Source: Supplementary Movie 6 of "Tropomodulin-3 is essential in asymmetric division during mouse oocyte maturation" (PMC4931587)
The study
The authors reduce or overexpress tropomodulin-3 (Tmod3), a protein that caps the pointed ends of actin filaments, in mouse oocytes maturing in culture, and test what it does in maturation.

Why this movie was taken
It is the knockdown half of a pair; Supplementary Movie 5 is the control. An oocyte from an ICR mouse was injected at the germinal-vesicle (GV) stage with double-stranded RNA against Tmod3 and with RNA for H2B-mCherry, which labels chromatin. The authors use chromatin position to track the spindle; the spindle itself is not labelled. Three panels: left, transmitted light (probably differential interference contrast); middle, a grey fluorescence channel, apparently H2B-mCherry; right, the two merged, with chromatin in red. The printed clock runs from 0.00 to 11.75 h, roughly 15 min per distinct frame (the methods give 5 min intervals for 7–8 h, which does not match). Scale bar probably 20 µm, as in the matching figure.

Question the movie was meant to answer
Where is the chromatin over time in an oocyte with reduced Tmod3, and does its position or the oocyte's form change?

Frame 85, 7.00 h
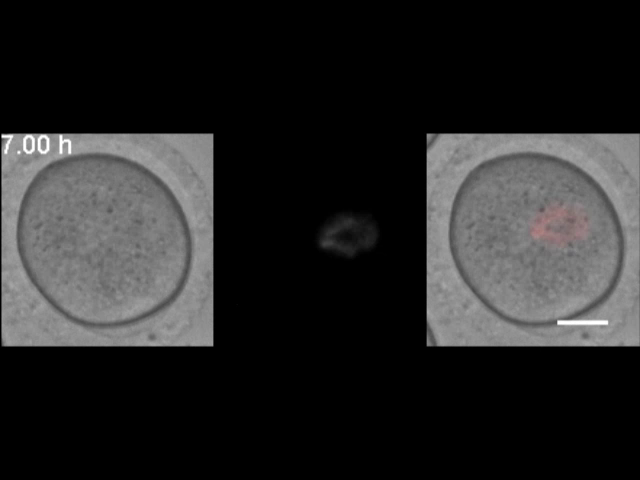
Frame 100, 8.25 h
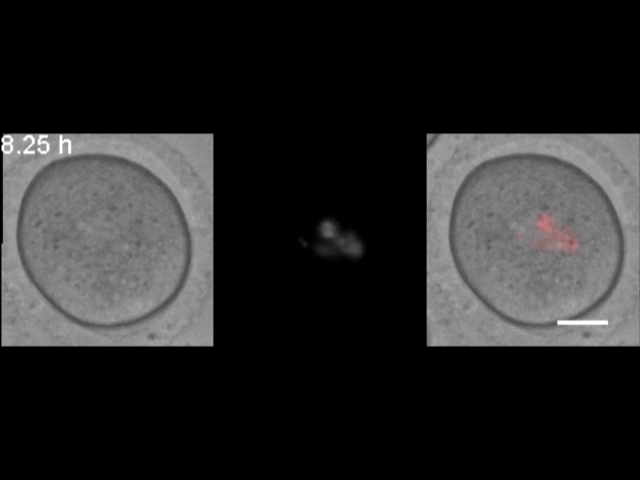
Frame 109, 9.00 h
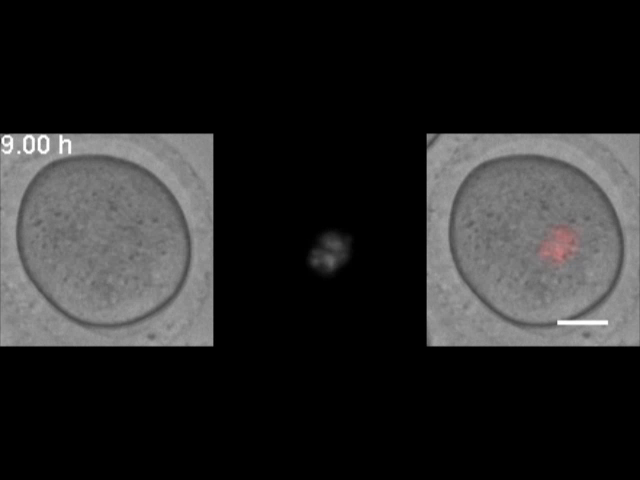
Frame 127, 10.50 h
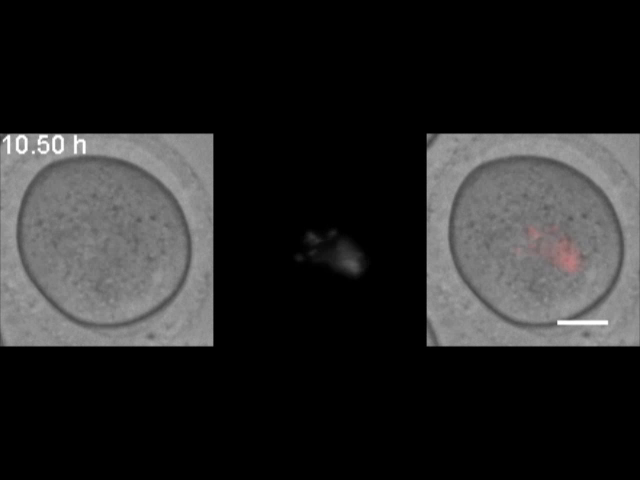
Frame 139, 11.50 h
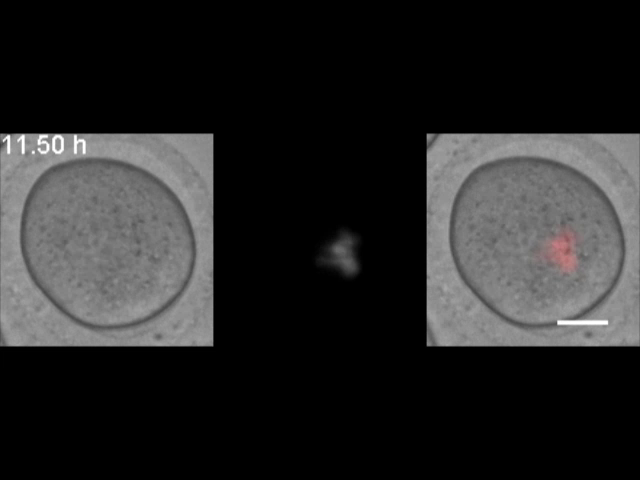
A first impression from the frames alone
Chromosomes move off-centre without a plate, a combination that loss of the actin mesh alone does not readily predict. Seen in the merge: the group moves about 10 µm off-centre by 7.00 h, never holds a recognisable plate, and neither reaches the cortex nor divides. Known: mouse oocytes without formin-2 build a spindle that stays near the centre and fail mainly in positioning and polar body extrusion. Here some movement occurs while alignment is poor, so the defect is not a simple copy of mesh loss. Inference: pointed-end capping may matter for actin within or next to the spindle as well as for transport, or a disordered spindle may be a poor load for transport forces. Injection or imaging damage and knockdown off-targets remain possible in a single cell.

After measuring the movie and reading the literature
Chromosomes drift off-centre without a lasting plate
In the one filmed mouse egg cell with reduced tropomodulin-3, the chromosomes moved about 11–13 µm from their start, showed no lasting flat plate in the plane filmed and did not divide; the paper's own graph already shows about this much movement as the knockdown average, and nothing yet ties the missing plate to the protein.

Two tests this claim needs could not be run: whether the merge stays registered after 5.00 h, and whether a tilted plate was missed. The evidence is 1 of 1 knockdown chromatin movies and one control.

A mouse oocyte normally gathers its chromosomes into a plate, moves the spindle to the cortex and expels a small polar body. The first reader saw a Tmod3-depleted oocyte whose chromosomes moved partway without a plate, and argued that mesh loss alone would not predict this.

The movement is in the merge. Chromatin lies within 3.4 µm of its start until 5.25 h, wavers, then reaches 11.0 µm at 7.00 h and peaks at 13.3 µm, about 20 µm or more from the cortex. Between 6 and 7 h it gains about 9 µm, close to the control's 10.6 µm: this cell moves and stops rather than creeping. The control reaches about 20 µm and divides by about 8 h. No lasting plate is seen: the control holds a compact bar, while this group keeps changing shape with satellites as late as 10.75 h. Its axis ratio is plate-like at several times, so the judgement rests on shape in one focal plane.

The grey panel and the merge disagree on position by an amount that shifts about 20 µm; the control has no such shift. Debris visible in both channels confirms the merge up to 5.00 h. Afterwards the displacement rests on the authors' transmitted-light alignment. The clear zone, a possible independent marker, stays near centre late, but the same test fails in the control.

The interpretation is not supported. Fig. 3F plots mean knockdown displacement, n=23, at about 12 µm. About 55% of mesh signal and half of Tmod3 staining remain, although the blot shows near-complete loss, so partial transport can be expected and a formin-2 null is not a fair comparison. About 80% of 141 knockdown oocytes reach MII, near control, so a cell that never divides is in the minority; injection, light, H2B load or chance could have stopped it.

Poor alignment with poor migration is also known: formin inhibition in mouse oocytes gave both, and the authors noted the difference from Fmn2-null. What is left as new is an untested suggestion about Tmod3 and alignment.

Commitment: residual-mesh migration plus an unexplained failure to align in one cell, about 55%. Cause and mechanism are untested. The decisive check is to score alignment in the authors' 23 knockdown and 15 control recordings, or in tubulin-stained siblings with the rescue RNA.

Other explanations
1. Reduced actin itself disturbs chromosome alignment (spindle actin). About 15%. For: actin drugs scatter chromosomes in human MII eggs, and that paper cites mouse MII work (PMC6789129); formin inhibition gives abnormal spindles (PMC4383420). Against: near-control MII rate in knockdown; alignment not scored.
2. A plate is present but tilted or out of focus. About 12%. For: single z slices; 7.00 h ring; plate-like axis ratios at several times; control also shows a face-on disc at 7.50 h. Against: shape changes for nearly 5 h with separate satellites.
3. Displacement is a late registration error. About 8%. For: panels differ by up to 20 µm, the shift begins at 5.00–5.25 h, close to the start of displacement, and no marker checks the merge afterwards. Against: debris match to 5.00 h, DIC-based alignment, stable merge oocyte, and a grey panel that is also off-centre late (but it is so early too, hence weak).
4. Injection, light or H2B-mCherry damage explains both features. About 10%. No marker here.
5. A disordered spindle is a poor load for transport (first reader): untestable here, and the 9 µm/h move argues mildly against it.

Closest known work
Nearest opened: PMC4931587 (source, opened) for displacement: same cell and population curve. Nearest opened outside it: PMC4383420 (opened by passages), formin inhibitor SMIFH2 in mouse oocytes, same group: less actin, impaired migration, irregular spindles and poor alignment, and an explicit contrast with Fmn2-null, where spindle formation is unaffected. Same: the pairing of defects and the contrast. Differs: drug rather than Tmod3 knockdown, fixed tubulin-stained cells.
PMC6789129 (opened by passages): actin drugs misalign chromosomes in human MII eggs; differs in species and stage.
PMC6959240 (opened by passages): initial migration needs FMN2, later phase Arp2/3 streaming near the cortex; no Tmod3.
PMC3128265 (opened by passages, little detail returned): Spire1/2 with formin-2.
PMC9947007 (PAK2) and PMC4768169 (Rab6a): abstracts only; MI arrest with misalignment is a common, unspecific phenotype.
No other Tmod3 oocyte paper appeared in two searches. Left as new: only an untested suggestion, from 1 cell, that Tmod3 affects alignment.

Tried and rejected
Position from the grey panel: rejected, not registered to the oocyte. Organelle-poor clear zone as a position marker: granule percentile under merge chromatin 0.14–0.33 at 0.5–5.00 h but about 0.42–0.65 from 6.50 h; while the chromatin is off-centre a clear patch often stays near the oocyte centre, which on its face speaks against the late merge position. The migrating control also rises to about 0.42–0.62, so the test fails its positive control and decides nothing. Cytoplasmic red background as an outline: clipped to zero. Axis ratio as a plate score: fails, ragged groups score as low as a real plate.

